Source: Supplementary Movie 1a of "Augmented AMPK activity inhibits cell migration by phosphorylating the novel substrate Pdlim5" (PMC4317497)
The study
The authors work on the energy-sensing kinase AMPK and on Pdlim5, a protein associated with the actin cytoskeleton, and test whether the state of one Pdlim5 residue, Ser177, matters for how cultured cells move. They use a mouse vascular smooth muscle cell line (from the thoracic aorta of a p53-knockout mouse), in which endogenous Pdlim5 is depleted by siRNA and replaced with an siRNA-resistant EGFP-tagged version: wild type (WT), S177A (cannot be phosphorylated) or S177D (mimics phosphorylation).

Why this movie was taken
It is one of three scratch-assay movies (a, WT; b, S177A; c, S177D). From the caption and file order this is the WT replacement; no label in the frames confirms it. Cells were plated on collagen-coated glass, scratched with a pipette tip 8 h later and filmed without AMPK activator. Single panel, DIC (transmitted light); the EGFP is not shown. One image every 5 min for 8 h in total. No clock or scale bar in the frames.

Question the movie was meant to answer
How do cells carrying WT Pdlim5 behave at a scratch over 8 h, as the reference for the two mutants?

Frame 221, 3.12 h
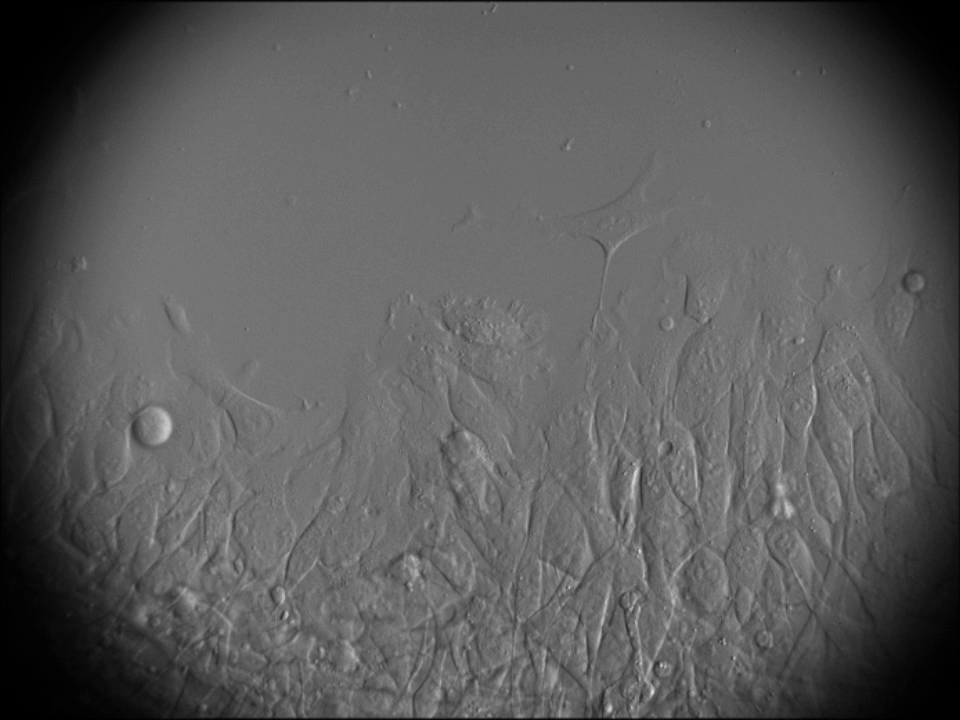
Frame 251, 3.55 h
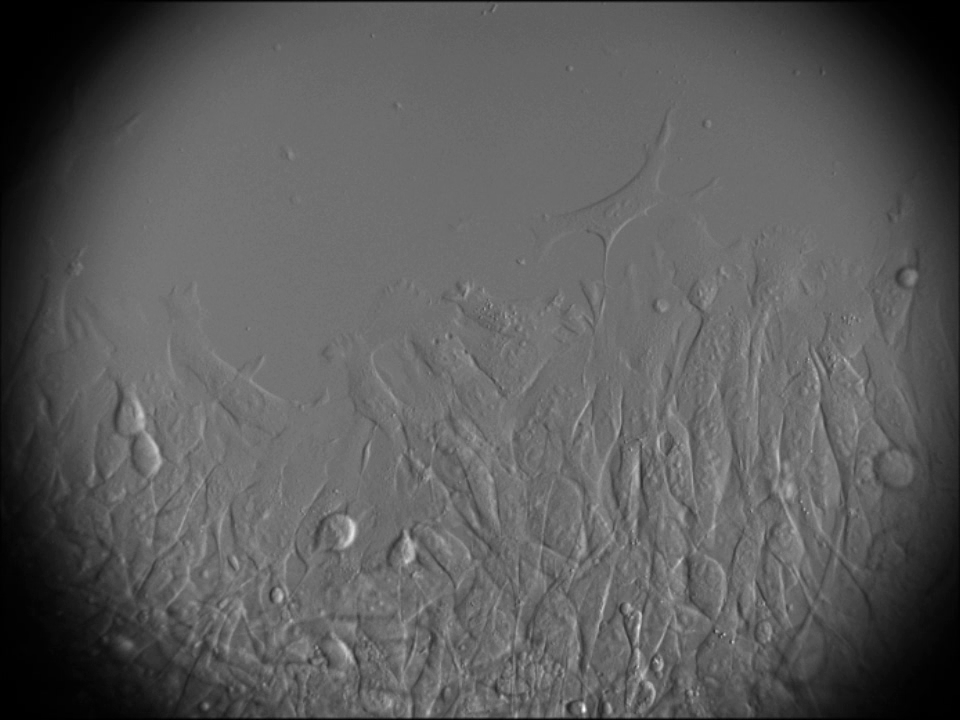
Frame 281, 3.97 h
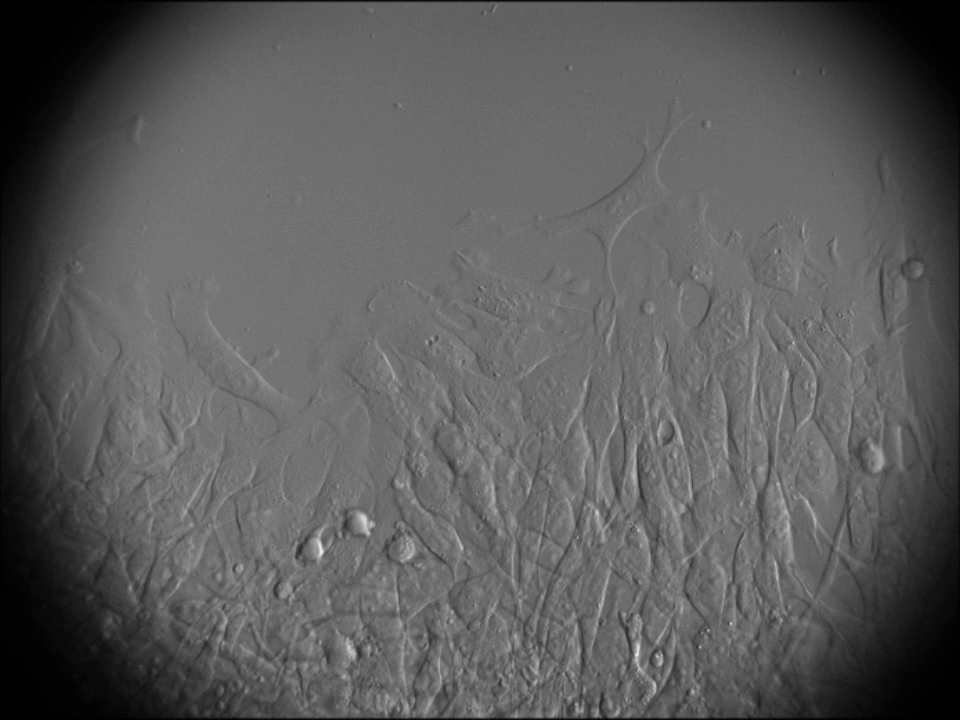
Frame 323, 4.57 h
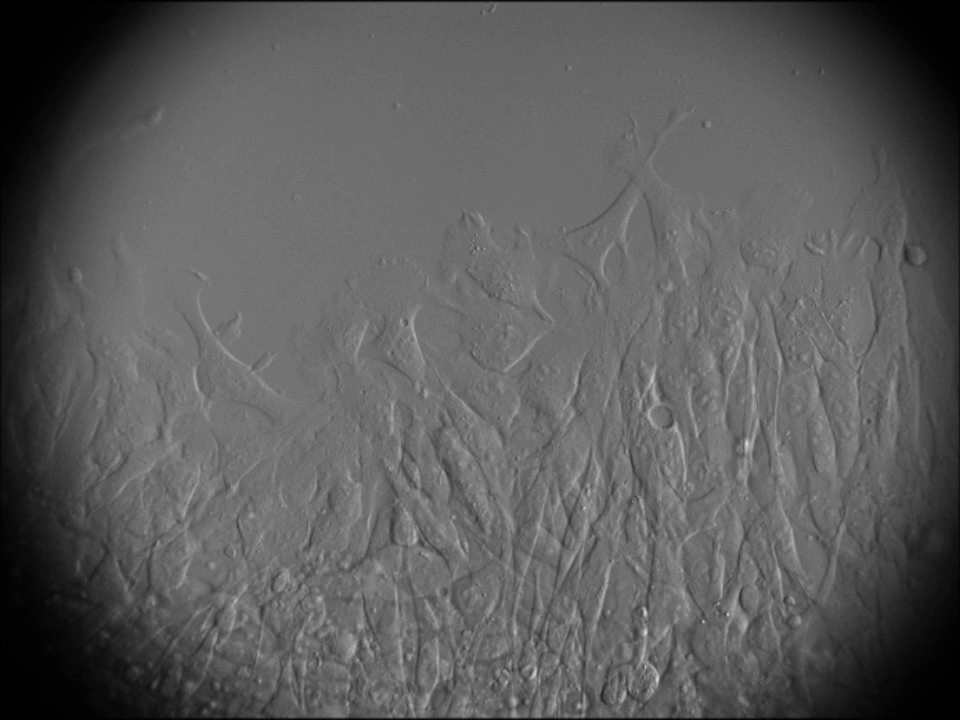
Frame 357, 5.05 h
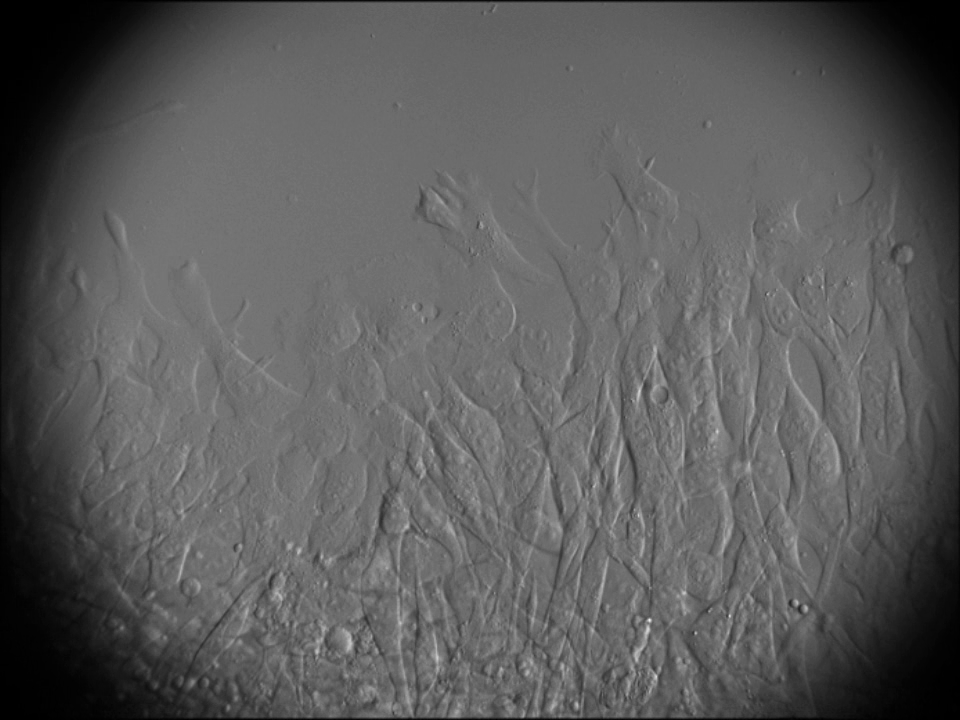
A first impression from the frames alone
A cell carries a round inclusion that swells, shrinks and fades while the cell keeps moving. Seen: a small round, sharply outlined inclusion is present in or on this cell by about 3.1 h. It is largest at about 4.3-4.6 h, when it takes up much of the cell's width, is smaller by 5.4-5.5 h and is barely traceable by 5.7-5.9 h. It stays at the gapward end and travels with the cell, and no note mentions it. Inference: it could be a large fluid-filled vacuole or fused macropinosome, or an engulfed dead cell or body being digested. Staying in front of the granular cell region would put it in the path of membrane and actin traffic. DIC alone cannot show whether it is inside, above or below the cell.

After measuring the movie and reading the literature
A watery bubble swells, then shrinks, inside one cell
In one crawling muscle cell, a body that looks like a bubble of fluid appears beside the nucleus, swells for about an hour and a half and then shrinks away over a similar time while the cell keeps moving, probably an unusually large and slow case of ordinary fluid uptake and disposal.

Two things cannot be tested here: without a z-stack, whether the body is enclosed by the cell; without dextran or lysosome labels, whether it is endosomal. The report concerns one body in one cell of one movie.

The first reader saw a round inclusion in a spindle-shaped cell behind the scratch edge and asked whether it was a fluid vacuole or a swallowed dead cell. The inclusion is real. The file contains about 96 distinct images five minutes apart, and the body is followed through about 40. It starts as an irregular spot among granules in front of one nucleus at about 3 h, grows from a radius of about 7 to 12.5 pixels over 90 minutes, and falls to about 4.5 in the 80 minutes after frame 346. It is still visible at 6.2 h, later than reported. Around frames 334-340 its outline becomes beaded and lobed, then round and smaller. Four ellipse fits failed, and growth is not shown to be smooth.

It travels with the nucleus behind it: 83 against 74 pixels towards the gap, with correlated steps (0.77), although the offset between them changes.

The decisive test is shading. In DIC, dense and dilute bodies are bright on opposite sides. Eight of eight rounded cells or bodies are bright on the right; the inclusion is bright on the left at twelve of twelve times. An intact engulfed corpse is therefore very unlikely. A hole would shade the same way. At peak the interior is far smoother than the sheet but slightly rougher than open medium in five of five images, which is only weak evidence against a hole. Birth among perinuclear granules, early sphere-like shading and closure to a point favour a vacuole; an adjacent cell edge at birth does not.

A signed detector found this event alone in the main movie and none in three other scratch movies; all fourteen short main-movie candidates were viewed. The detector is insensitive, and one cell says nothing about Pdlim5 or migration.

The paper uses the movie only for migration. Figs 3 and 5, Supplementary Figs 6, 7 and 11 and the searched text show or describe no such vacuole. Macropinosomes that shrink by ion and water exit are established, as are enlarged macropinosomes and fused endosomes. What is left is a slow, spontaneous swell-then-shrink course in one smooth muscle cell: a documented single example of a known kind, of modest interest.

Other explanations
1. Hole through the cell, or gap between two overlapping cells. For: same shading as a vacuole; flat, smooth interior at peak; an adjacent cell edge on the left at birth; offset from the nucleus drifts. Against: starts as a small spot among perinuclear granules, is bounded by cytoplasm, stays beside one nucleus for over 3 h, becomes round and closes to a point; early shading is continuous as for a sphere (fitted flatness near 1 at f215-257). Interior texture test: 2.1-2.7 against 1.7 (95th percentile of open gap), above it in 5 of 5 peak images. This is only weakly against a hole, since curved rim shading may add to it. Not excluded without z. About 9%.
2. Engulfed dead cell or apoptotic body being digested. For: round, shrinks; rounded and dead cells are present. Against: 8 of 8 dense bodies shade the opposite way, smooth interior, grows before shrinking, no body seen arriving. A fully liquefied remnant would not be distinguished. About 3%.
3. Low-index blister under or above the cell. Cannot be tested. About 2%.
4. Compression, repeated-frame or focus artefact. Persists through ~40 distinct images with the same shading sign. Under 1%.
5. Effect of Pdlim5 state or of migration. One cell, no replicate: not testable.

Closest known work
NEAREST, opened at passages: PMC9203271: macropinosomes in macrophages and EGF-stimulated HT-1080 cells shrink by Na+ (TPC) and Cl- (ASOR/TMEM206) exit with water loss. Same: a fluid vacuole that shrinks gradually in a living cell. Different: stimulated and dextran-labelled, no 90-min swelling described in the passages read. What is left as new: only the slow spontaneous swell-then-shrink course and large size in one vascular smooth muscle cell moving in a sheet.
PMC9630563 (opened at passages): review; macrophage cell volume is restored by 30 min after M-CSF; shrinkage, then crenation and tubulation. Different: cell type, faster.
PMC4689489 (opened at passages): PDGF-stimulated fibroblasts; macropinosomes 0.2-5 um; enlarged ones with mutant DGK-zeta; constitutively active Rab5 gives large endosomes by homotypic fusion. Different: perturbed cells.
Openings only, not opened: PMC9944300 (giant vacuoles as inverse blebs in Schlemm's canal cells), PMC6169148 (drug-induced phase-lucent macropinosomes), PMC8342753 (later AMPK-Pdlim5 work).

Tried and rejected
Unsigned ring-edge circle fit failed; replaced by a signed template and a DIC ellipse model, with four ellipse fits discarded on inspection. The first round-cell control used coordinates shifted by the sheet header and landed beside the cells; redone in a check. The first automated search returned nothing, probably out of time; rerun in checks. First texture measure included part of the shading ramp; repeated with a smaller disc and the ramp removed. In-sheet gap boxes in a check at f381-387 include a cell edge, so only their minimum (1.3-1.4) or the f351 box (minimum 0.8, median 1.7) is usable. No physical size is claimed: no scale bar. The f340-346 step was not quantified as volume loss because the f340 fit is poor. Cell speed with and without the vacuole was not compared.

